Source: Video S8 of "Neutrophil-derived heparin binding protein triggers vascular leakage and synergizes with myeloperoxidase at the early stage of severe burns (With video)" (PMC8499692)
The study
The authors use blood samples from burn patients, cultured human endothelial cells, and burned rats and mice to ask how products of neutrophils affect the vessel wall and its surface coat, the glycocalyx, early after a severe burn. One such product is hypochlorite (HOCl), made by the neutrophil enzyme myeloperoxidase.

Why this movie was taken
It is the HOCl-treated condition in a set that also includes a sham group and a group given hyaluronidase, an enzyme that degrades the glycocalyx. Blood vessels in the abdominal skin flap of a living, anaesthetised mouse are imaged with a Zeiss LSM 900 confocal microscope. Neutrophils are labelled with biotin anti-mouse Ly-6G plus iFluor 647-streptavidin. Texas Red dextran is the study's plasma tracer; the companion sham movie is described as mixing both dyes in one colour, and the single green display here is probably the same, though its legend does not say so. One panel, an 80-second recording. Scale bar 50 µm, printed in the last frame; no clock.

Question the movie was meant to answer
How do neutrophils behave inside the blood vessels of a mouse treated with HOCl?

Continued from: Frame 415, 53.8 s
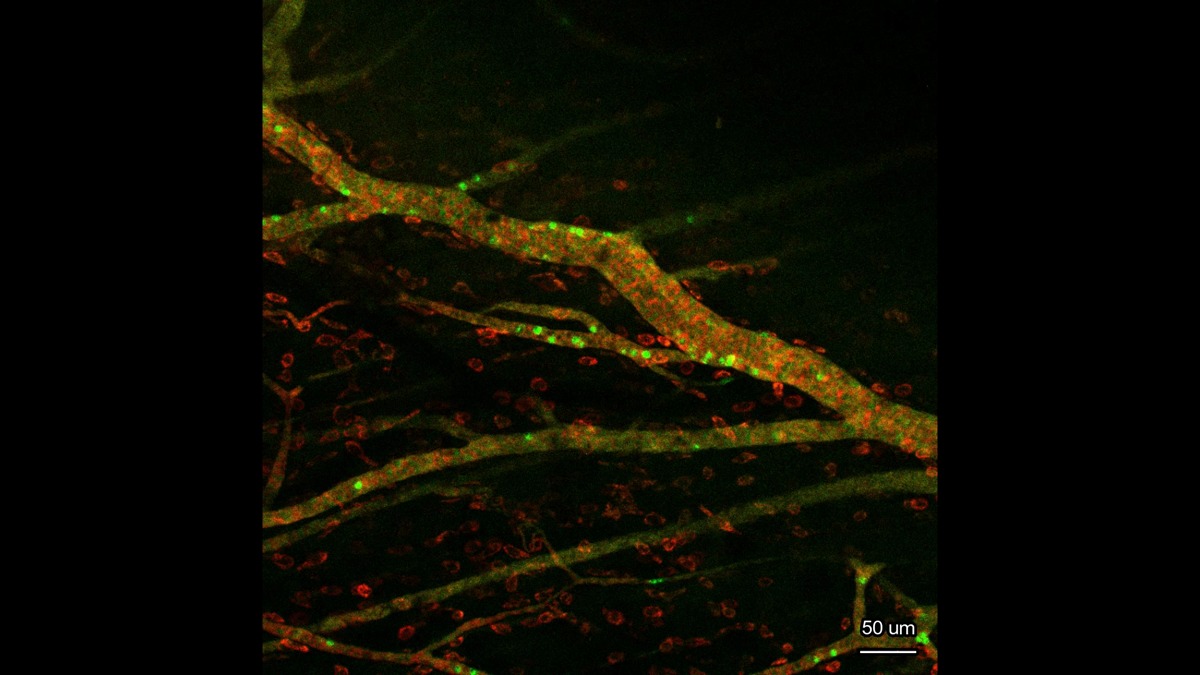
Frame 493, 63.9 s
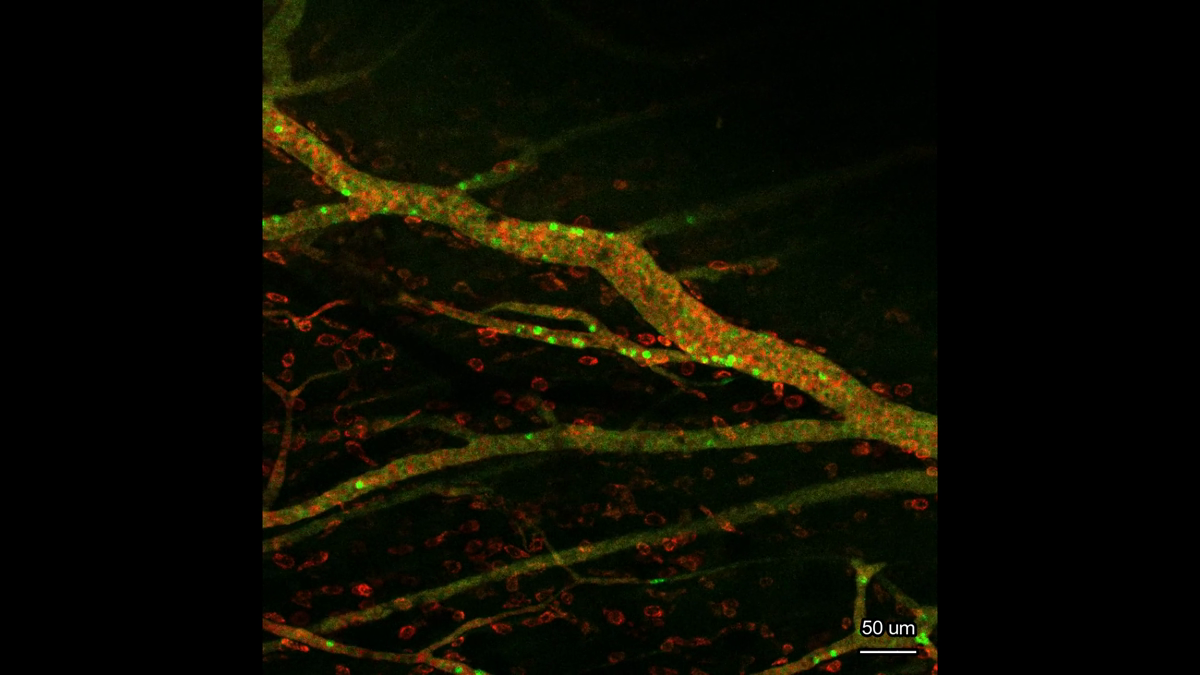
The venule and its tributaries are holding neutrophils in place while blood passes them inside the same lumens. Ly-6G-marked cells along the wide vessel, in the crowded tributary and at the junction keep their positions, apart from one junction neutrophil that shifts about 5 µm. Beside those in the wide vessel, the dextran pattern keeps moving, which makes attachment more likely than stalled flow there. In the narrow tributary, trapping remains possible.

The clearest mover again is the neutrophil in the lower tributary, now placed within its dextran-filled lumen. It advances about 12 µm toward the wide vessel, mostly in the first 5 s, then nearly stops. A dimmer neutrophil over the wide vessel's lumen again advances about 13 µm in 6 s. Both average roughly 2 µm/s if playback is real time, which would fit very slow rolling toward integrin arrest; if playback is threefold fast, the true rate is about 0.7 µm/s, closer to crawling.

Their paths and timing repeat the first segment because this is the same recording, so they are no independent second events and add no adhesion time. HOCl's role still needs the sham comparison.

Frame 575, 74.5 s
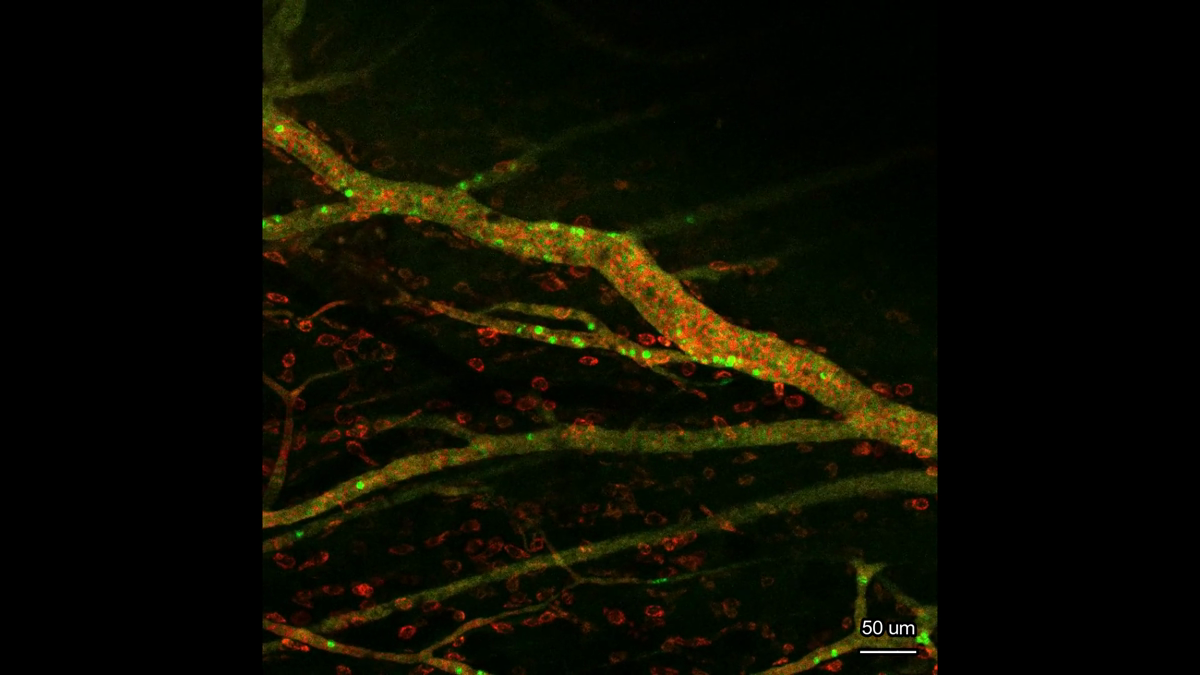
The venule wall is still holding almost all of its neutrophils while blood renews beside them. Ly-6G-marked cells along the margins, at the junction and in the crowded tributary keep their places for another 10 s of playback, and the nearby dextran mottling in the wide vessel keeps moving downstream. One upstream cell edges about 2 µm downstream, slightly more than its neighbours. At roughly 0.2 µm/s or less, this is far slower than typical rolling and fits Mac-1-dependent crawling, although drift accounts for part of it.

The slowed neutrophil in the lower tributary grows indistinct toward the end, but a faint Ly-6G body stays a few micrometres farther along inside the lumen. It more likely moved out of focus around the wall than detached, and nothing suggests emigration.

A compact Ly-6G-bright body appears only at the end, inside the dextran-filled thin vessel next to that tributary, probably a neutrophil passing in flow. It is the first segment's brief visitor seen again, since the recording is replayed, rather than new recruitment. The interstitium shows no growing dextran halo.

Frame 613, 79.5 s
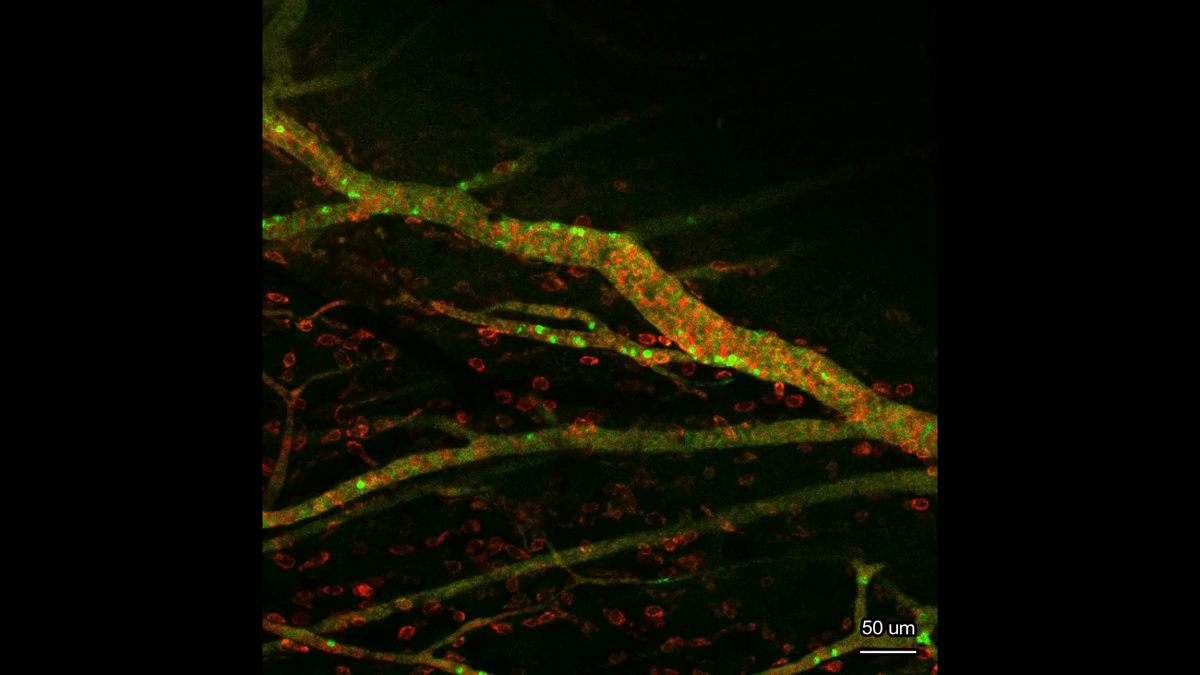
The venule wall ends the recording still holding nearly all its neutrophils under slow flow. Ly-6G-marked cells at the junction and along the margins keep their places, as does the one lying over the wide vessel's lumen downstream, while the dextran mottling around them moves on. A free cell could not stay there, so that neutrophil is probably bound to the near or far wall. The neutrophil in the thin vessel is gone by the next second of playback, showing what an unattached cell does.

One upstream cell loosens its hold. It creeps about 1 µm until about 78 s, then slips another 2–3 µm downstream, stretches along the vessel and begins to dim. Neighbours shift 1 µm or less, so this is mostly its own movement: brief rolling, crawling around the wall or early detachment. It is the first segment's ending shown again.

Retention through a full pass, without visible emigration or gross leak, fits an adhesive wall: about 27 s of playback, or about 80 s if the stated duration is the recording time. Slow flow may itself help cells stay. Glycocalyx loss could expose adhesion molecules, but the coat is not imaged, and HOCl's role depends on the sham comparison.

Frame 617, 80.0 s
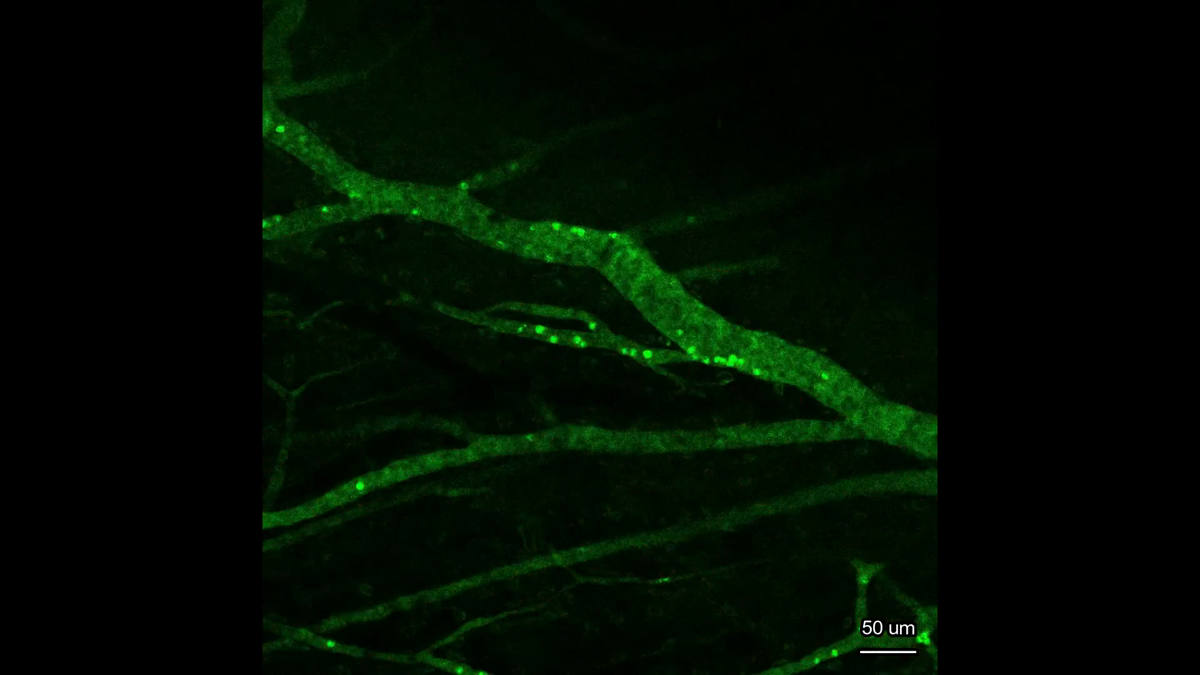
The vascular bed shows no clear biological change. The display shows only the Ly-6G channel, so the ring-like cells outside the vessels have dropped from view rather than left the tissue. Their near absence here strengthens the reading that they are dextran-marked resident or perivascular cells, not emigrated neutrophils.

The Ly-6G-marked neutrophils along the venule's margins, at the junction, in the crowded tributary and over the wide lumen downstream occupy nearly the same places as before. The venule's lumen still has a diffuse haze without dextran shown, which fits unbound antibody or bleed-through.

This is not the recording starting over: the blood mottling and the dimmed upstream neutrophil match the last image of the first segment, and the dextran channel simply has no picture for that time point. The movie therefore ends on the recording's final moment, with most neutrophils still in place after one full pass under flow and no visible emigration, consistent with an adhesive wall. Whether HOCl caused it, perhaps by thinning the glycocalyx, still depends on the sham comparison and on imaging the coat itself.

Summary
Blood drains through tributaries into a wide vessel, probably a venule, whose wall holds neutrophils against a slow flow. Selectins normally slow such cells and integrins arrest them, while an intact glycocalyx limits contact. From 0 to 26.5 s, most Ly-6G-marked neutrophils along the margins, at a tributary junction and in that crowded tributary kept their places while nearby blood mottling moved on. In the larger tributary joining downstream, one neutrophil advanced about 12 µm, nearly stopped, then faded after about 15 s, leaving a faint body. A dimmer one in the wide vessel advanced about 13 µm in 6 s. Near 24–26 s, an upstream cell slipped about 3 µm and dimmed.

From 27 to 53 s, a second channel, probably Texas Red dextran, showed plasma and erythrocytes drifting downstream by about 7–10 µm per image, without a growing halo of leaked tracer. From 53.8 to 79.5 s, the overlay placed nearly all neutrophils inside vessels. The three segments show the same recording three times, about 43 images each, and the view at 80 s is its last image. If the stated 80 s is the recording time, as the image counts of the companion movies suggest, playback is about threefold fast and retention lasted about 80 s.

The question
The movie answers this largely. In this HOCl-treated mouse, most visible neutrophils stay in place inside venule-like vessels; few roll or crawl, and any detachment is uncertain. Comparing 0.0 with 26.5 s shows the retention, 37.1–52.7 s shows blood renewal, and 53.8–79.5 s shows neutrophils within perfused lumens. About 85% of bright Ly-6G bodies still have a body at the same place 19 images later. In the sham movie this holds for about a quarter or fewer, and most neutrophils there move along the vessel, so retention is greater here. Hyaluronidase gives about a quarter too, with many cells creeping or rolling. This is one movie per treatment, in different vessels, so flow and vessel type could add to the contrast. Firm adhesion is the best reading in the wide vessel, helped perhaps by sluggish flow; trapping remains possible in narrow branches. The common 30 s test is met only if the 80 s is recording time, and fast-flowing cells may be missed. No emigration or gross leak is visible. Whether glycocalyx loss caused the adhesion requires imaging the coat.

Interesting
1. Many ring-like cells outside the vessels carry the dextran-channel signal but little or no Ly-6G. They could be perivascular macrophages, which in mouse ear skin take dextran directly from the blood without inflammation (PMC4961461), so they need not report a leak. Nonspecific staining is possible. I am fairly sure they are not Ly-6G-labelled neutrophils, but unsure of their identity. CD64 or F4/80 staining, with a no-dextran control, would test this.

2. Neutrophils gather at one junction and its tributary, while a long, straight vessel, possibly an arteriole, holds almost none. Local shear, adhesion molecules or upstream delivery could explain this. The pattern is clear, the cause is not. Mapping flow speed, ICAM-1 and glycocalyx in the same vessels, before and after HOCl, would help, and would show whether slow flow itself favours retention.

3. A few round gaps, about 7–13 µm across, stay fixed in the venule and lower tributary in both channels while blood moves around them. They could be bound leukocytes without Ly-6G, such as monocytes, or indentations of the wall. Their fixed position is clear, their identity is a guess. A pan-leukocyte label such as CD45, with fast three-dimensional imaging, would identify them and show whether fading neutrophils detach or only leave the focal plane.

